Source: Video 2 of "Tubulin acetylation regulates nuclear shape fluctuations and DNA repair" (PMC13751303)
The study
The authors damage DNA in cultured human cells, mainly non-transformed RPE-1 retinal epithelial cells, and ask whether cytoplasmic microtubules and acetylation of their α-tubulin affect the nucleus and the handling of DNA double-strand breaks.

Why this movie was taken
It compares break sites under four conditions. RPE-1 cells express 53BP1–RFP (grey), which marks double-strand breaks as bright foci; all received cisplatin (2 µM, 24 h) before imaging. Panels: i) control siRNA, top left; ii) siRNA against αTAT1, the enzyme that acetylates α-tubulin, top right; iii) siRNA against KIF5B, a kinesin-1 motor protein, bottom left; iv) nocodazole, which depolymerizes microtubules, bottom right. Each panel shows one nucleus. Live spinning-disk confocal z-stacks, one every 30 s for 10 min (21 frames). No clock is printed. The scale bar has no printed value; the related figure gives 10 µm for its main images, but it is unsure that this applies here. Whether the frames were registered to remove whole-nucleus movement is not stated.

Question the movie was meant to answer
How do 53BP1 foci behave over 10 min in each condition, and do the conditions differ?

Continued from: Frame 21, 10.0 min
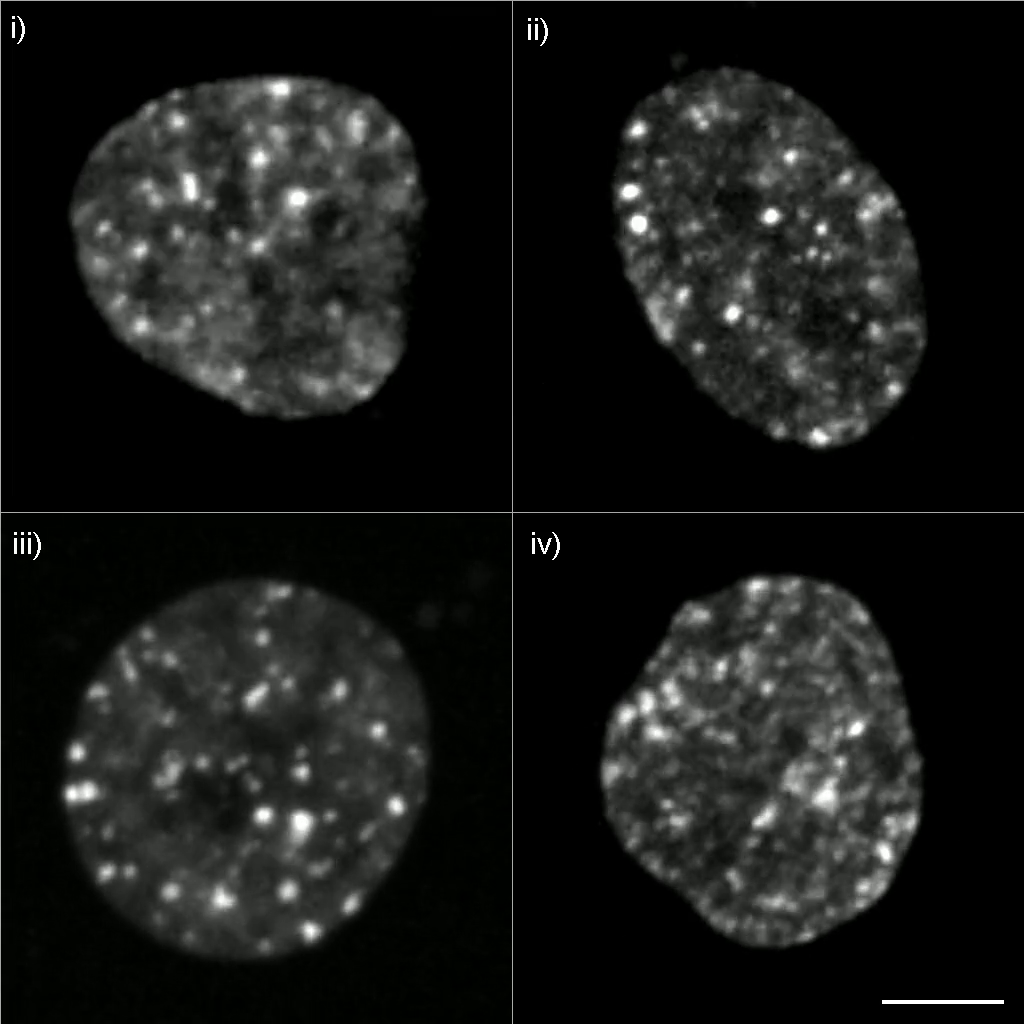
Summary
Cisplatin damage has recruited 53BP1–RFP to many chromatin sites. That chromatin is held in a polymer network and partly anchored to the lamina, which in other work is coupled to microtubules through LINC complexes. All four nuclei already carry many foci at 0.0 min. Over ten minutes, the foci behave as tethered, deformable material: most recognisable ones shift by less than their own width, while their shapes change and recover.

The control nucleus moves and deforms most, especially early: its flattened side advances between 2.0 and 2.5 min, and foci condense, stretch into streaks and bars, and recoil. Its foci then slow, and the advanced fringe draws back in part from about 8.5 min. The αTAT1-depleted nucleus reshapes single foci from about 4.0 min and matches the control's focus displacement late on. The KIF5B-depleted and nocodazole-treated nuclei are the steadiest, although weaker 53BP1 still rearranges in both. All four nuclei lose about 15 to 20% of their displayed 53BP1 signal, as bleaching would produce, and no focus shows clear completed repair. Movement in depth or 53BP1 exchange could explain some shape changes.

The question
The movie answers this for four nuclei, not for the conditions. In every nucleus, foci move locally rather than cross it, but not equally. After removing drift and rotation, typical foci shift over ten minutes by about 0.4 of a focus width in the control, 0.3 after αTAT1 depletion, and 0.15 to 0.2 after KIF5B depletion or nocodazole. Over five minutes the control's shift is about 0.3 and the other three are all below 0.2. This direction fits microtubules and kinesin-1 passing force to chromatin, and in other work nocodazole and taxol both reduce break mobility in BRCA1-deficient mouse cells (PMC12174318).

Several limits remain. Each condition has one nucleus, and nuclei vary: in another of the study's movies (Supplementary Video 10), the control's foci move no more than those of the αTAT1-depleted nucleus. Focus type may also contribute, since compact 53BP1 foci are largely stationary in other work while amorphous ones change shape (PMC12461648), and the control's foci look less compact than those after KIF5B depletion. Residual motion after nocodazole shows that other sources of motion, or localisation error, remain.

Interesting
The control's chromatin seems to stretch coherently. Interior foci beside the probable nucleolus shift by about half a focus width away from the flattened side between the start and end of the movie, while foci near that side shift by about a third the opposite way, and neighbours tend to move alike. A simple sideways drift would not do this; local strain or nuclear tilt could (moderate confidence). Tracking foci in 3D against lamin and histone markers would separate them.

Faint strands appear transiently: along the control's flattened side at 1.0 to 3.0 min, within the αTAT1-depleted nucleus around 3.0 min, and near the nocodazole-treated rim at 10.0 min. They could be envelope folds or tubules, which in other work can contact breaks (PMC12174318), or chromatin strands (low confidence). Co-imaging lamin, 53BP1 and tubulin would test this.

A focus near the upper end of the αTAT1-depleted nucleus elongates, rounds and finally breaks into a loose group by 10.0 min, losing peak brightness faster than its nucleus as a whole. It may be loosening or losing 53BP1, or leaving focus (low confidence). A nearby interior focus dims only as much as the whole nucleus, so bleaching is enough for it. Longer volumetric imaging with a γH2AX-reading probe would help.

